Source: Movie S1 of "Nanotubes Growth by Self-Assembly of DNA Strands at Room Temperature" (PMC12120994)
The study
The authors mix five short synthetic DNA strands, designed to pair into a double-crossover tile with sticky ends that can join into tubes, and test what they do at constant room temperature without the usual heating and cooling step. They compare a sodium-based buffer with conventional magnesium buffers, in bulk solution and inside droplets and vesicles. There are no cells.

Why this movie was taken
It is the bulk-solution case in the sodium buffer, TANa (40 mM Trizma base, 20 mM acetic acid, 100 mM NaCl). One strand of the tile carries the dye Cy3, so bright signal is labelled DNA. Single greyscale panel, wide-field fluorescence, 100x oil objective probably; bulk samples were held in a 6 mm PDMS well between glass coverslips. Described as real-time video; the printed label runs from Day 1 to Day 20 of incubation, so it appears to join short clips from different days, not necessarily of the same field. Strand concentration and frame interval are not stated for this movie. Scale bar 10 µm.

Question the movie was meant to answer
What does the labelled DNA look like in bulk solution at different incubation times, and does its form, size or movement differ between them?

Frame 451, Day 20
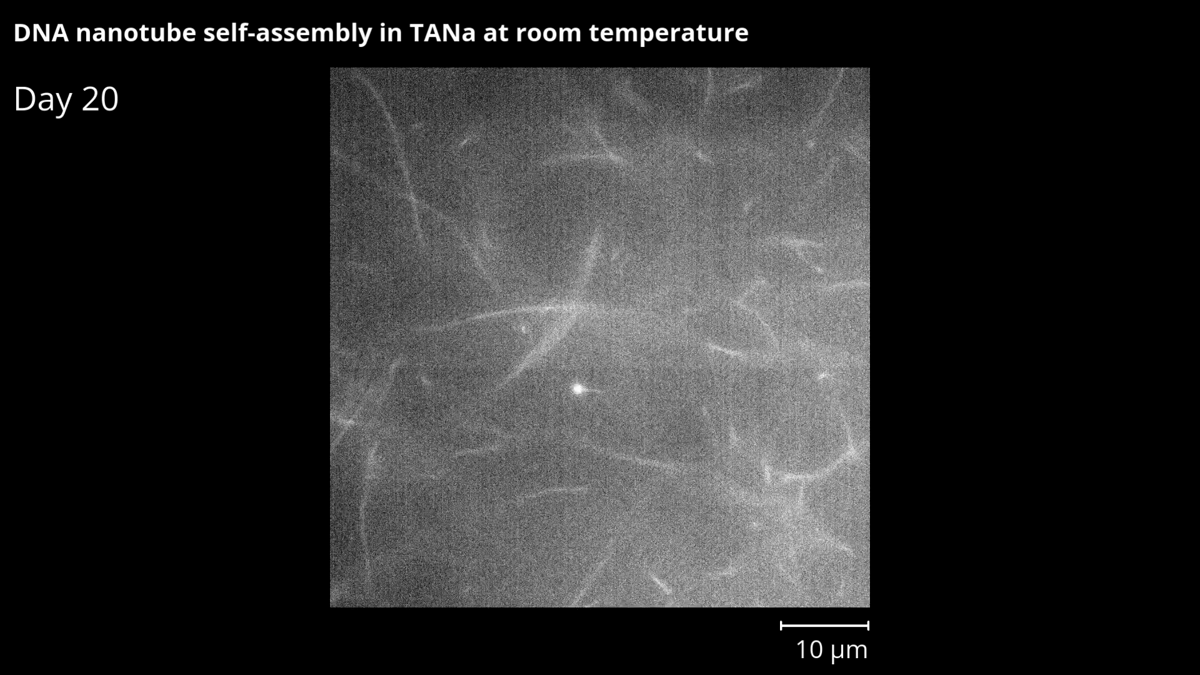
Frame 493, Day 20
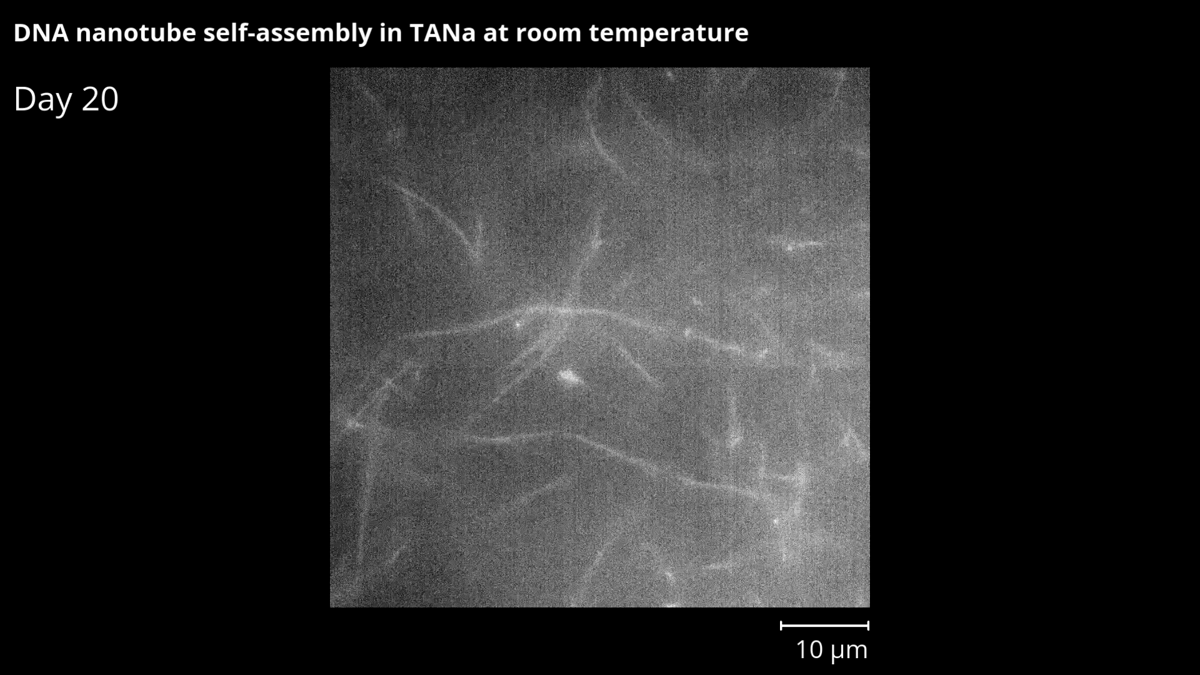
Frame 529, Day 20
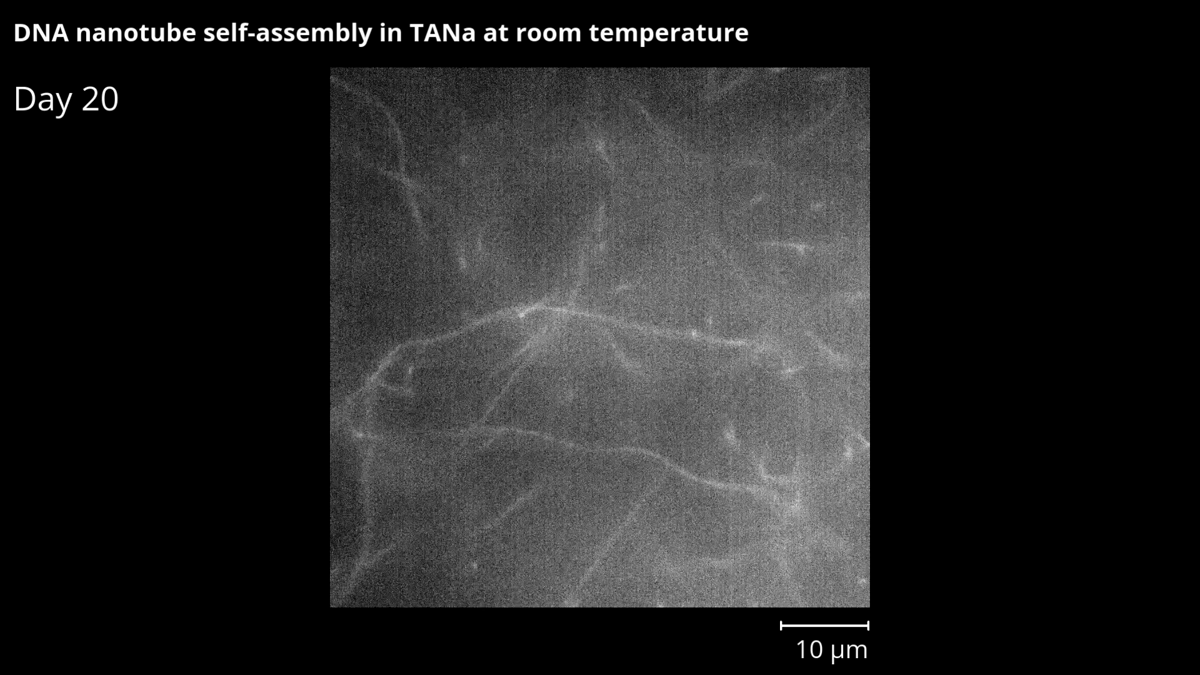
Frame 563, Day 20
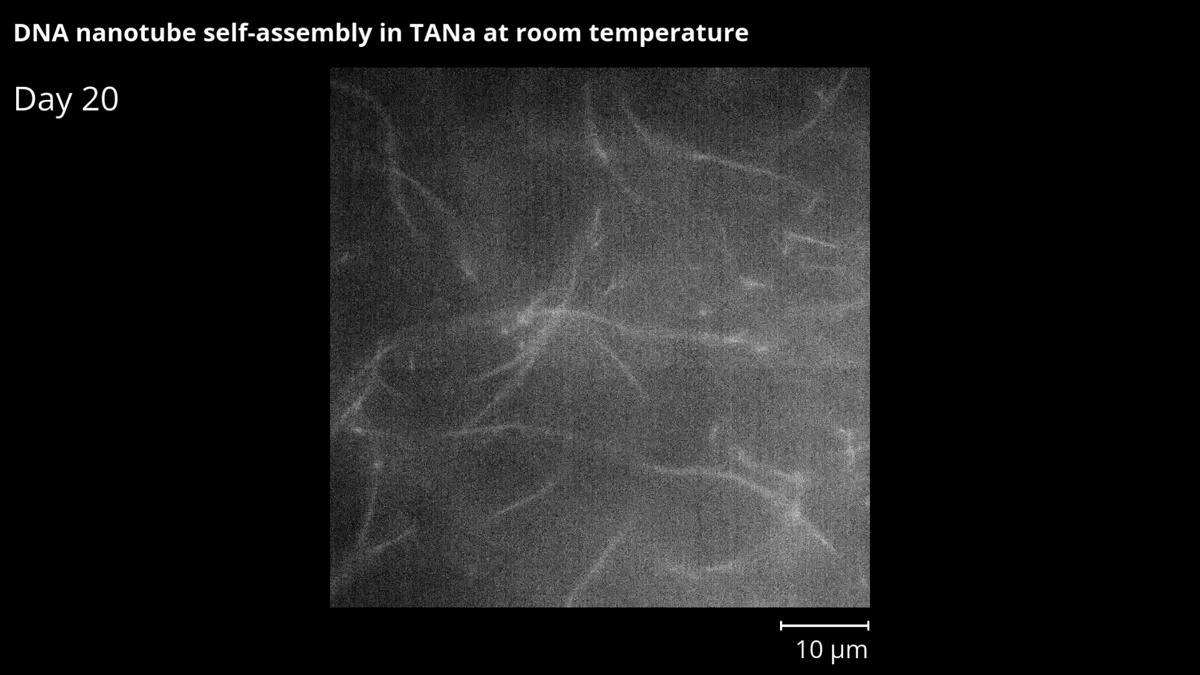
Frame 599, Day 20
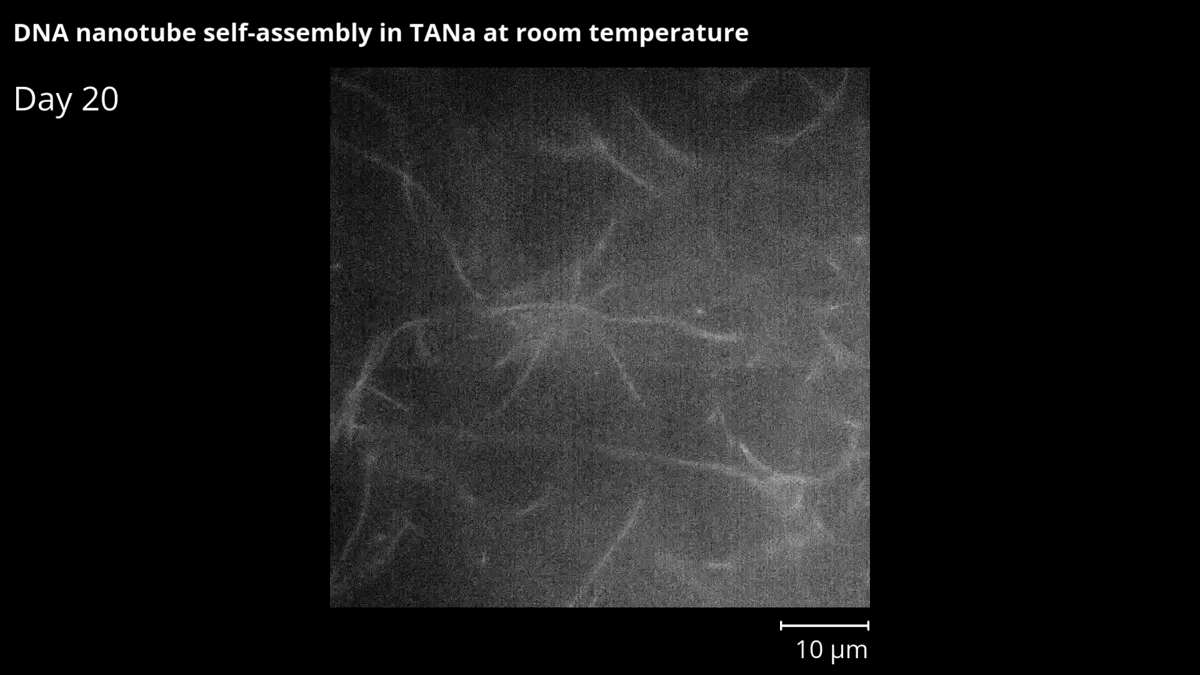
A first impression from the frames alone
Aster-like node with several arms on a long tube. Frames: strands fan out above and below one stretch of the central filament, and the meeting place persists through the clip while arms fade, sharpen and bend. The parts below it separate into nearly parallel strands. Inference: several tubes are held at one place, by a branched lattice defect, sticky-end contacts or entanglement. A chance crossing in depth should drift apart, though slow motion of long tubes makes 150 frames a weak test. If such nodes are bonded, aged samples could become a sparse gel without any added crosslinker.

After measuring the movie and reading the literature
Star-shaped meeting point of DNA tubes
In one Day 20 clip, several long DNA tubes appear to radiate from one spot through about 50 distinct images, but the movie cannot show whether they are joined or merely overlap or tangle.

The decisive tests of a bond could not be run: there is no z-stack, no flow, and no stable mark to show whether one tube slides along the other. I therefore separate what is seen from what is guessed.

Seen, in one node of one clip: at Day 20 a long DNA tube crosses the field, and near its middle a diagonal strand meets it, dividing below into two near-parallel strands. One clear and one faint spoke to the right point roughly inward. A polar map shows the spokes across the clip's 50 or so distinct images, while a bright blob beside them fades from focus. The first reader's description is right, with corrections: 150 frames hold only about 50 images; the two right-hand spokes do not visibly reach the tube and extrapolate about 1.1 and 3.3 um from the node; and the junction turns hazy at the end.

Whether the tubes are held is undecided. Against holding: when the same segments are scattered at random, the node exceeds the chance limit in only 1 of 5 time windows; filaments near it travel as far as other rods; no clean hinge appears; and the long tube and upper arm do not share focus changes. For holding: the node equals the field's best convergence in 3 of 5 windows; tracks near it rotate less than other Day 20 rods, 6.0 against 8.3 degrees over five images, from only five tracks; the long tube wobbles least near the node; and two pairs of arms, both involving the lower-left arm, share focus changes slightly beyond chance.

Persistence is the main argument for a bond, but I infer a clip of only 5-7 seconds. One Day 3 branch forms and vanishes within about ten images; one Day 10 Y is visible in 7 of 7 sampled images. None of the four other movies shows this condition.

The paper says only linear structures were detected in bulk, citing this movie, and its length analysis deletes intersections. Its Day 20 electron micrograph nevertheless shows foci with radiating tubes, which drying could produce. Later work from the same laboratory puts overlap near 32 nM strand and needs a condensing agent for networks. This movie's concentration is not stated; the paper's bulk figures use 0.5-1 uM, so crossings and entanglement are expected.

Commitment: overlap or loose entanglement 65%, held node 27%, glass contact 5%, artefact 3%. The cause is untested, and one node says nothing about a gel. A z-stack, or minutes of tracking with two-colour tubes, would settle it.

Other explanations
(a) Truly held node, by sticky-end contact, lattice defect or shared aggregate: about 27%. For: whole-clip persistence, slower rotation near the node, least tube wobble near the node, a lasting Day 10 Y, and radiating dark foci in the paper's Day 20 TEM. Against: convergence above chance in only 1 of 5 windows, no clean pivot, long-tube and upper-arm focus uncoupled, two spokes do not reach it; TEM foci could be drying. The molecular cause is untested.
(b) Side-by-side bundling that splays, without a point bond: compatible with the best explanation and with (a), so not a separate share. The lower-left arm separates into two near-parallel strands and the upper arm ends in a fork. It does not by itself explain the meeting with the long tube. Side-to-side joining of DNA nanotubes is reported under crowding in PMC5645730.
(c) Display or decoding artefact: about 3%. Repeated frames, bleaching and a fixed sensor seam exist, but the spokes move independently of them.
(d) Stuck to the glass: about 5%. The node moves and defocuses, but the movie has no surface reference.

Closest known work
Nearest opened: PMC12532283 (passages read). The same laboratory shows DNA nanotubes forming vast interconnected networks in bulk when spermine or another condensing agent is added, also in a 100 mM NaCl buffer; without it they fluctuate freely. It estimates an overlap concentration C* of about 32 nM strand. Same: tubes meeting in bulk. Different: a condensing agent is needed, and adding Na+ to the Mg-buffer spermine networks dissolves them. What would be left as new is only a held multi-arm node in sodium buffer without any added agent, and that is untested here. It cites Glaser 2016 (New J Phys) for crowding-induced DNA nanotube asters and Jiang 2024 (Nanoscale) for Y-seed networks; neither opened.
PMC10134436 (passages read): DNA nanotube networks entangled without crosslinker, elastic with crosslinkers.
PMC5645730 (passages read): end-to-end and side-to-side joining of DNA nanotubes, lateral bundling with crowding.
PMC8879693 (not opened, abstract opening only): DNA nanotubes reptating in entangled and crosslinked actin.
PMC10278166 and PMC9134502 (not opened): bundles by designed links or crowders.

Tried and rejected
Orientation-convergence map: a point near the node ranked fifth in its field; its threshold was coarse. Common point fitted to seven arms: unstable (rms miss 5.7-18 px by sub-clip), because two-radius lines on curved arms are noisy. Fiducial tracking of a dot on the long tube and of the upper tip jumped between features, so sliding was not measured. Pivot test: contaminated by neighbouring strands, no clean hinge. Focus by eye first suggested two depth groups; 2 of 12 arm-pair correlations passed the shifted null, both involving LL, so neither a common depth nor separate depths is established. The convergence null used 40 draws and a half-density grid, so its maxima are slightly too low, which favours the node.

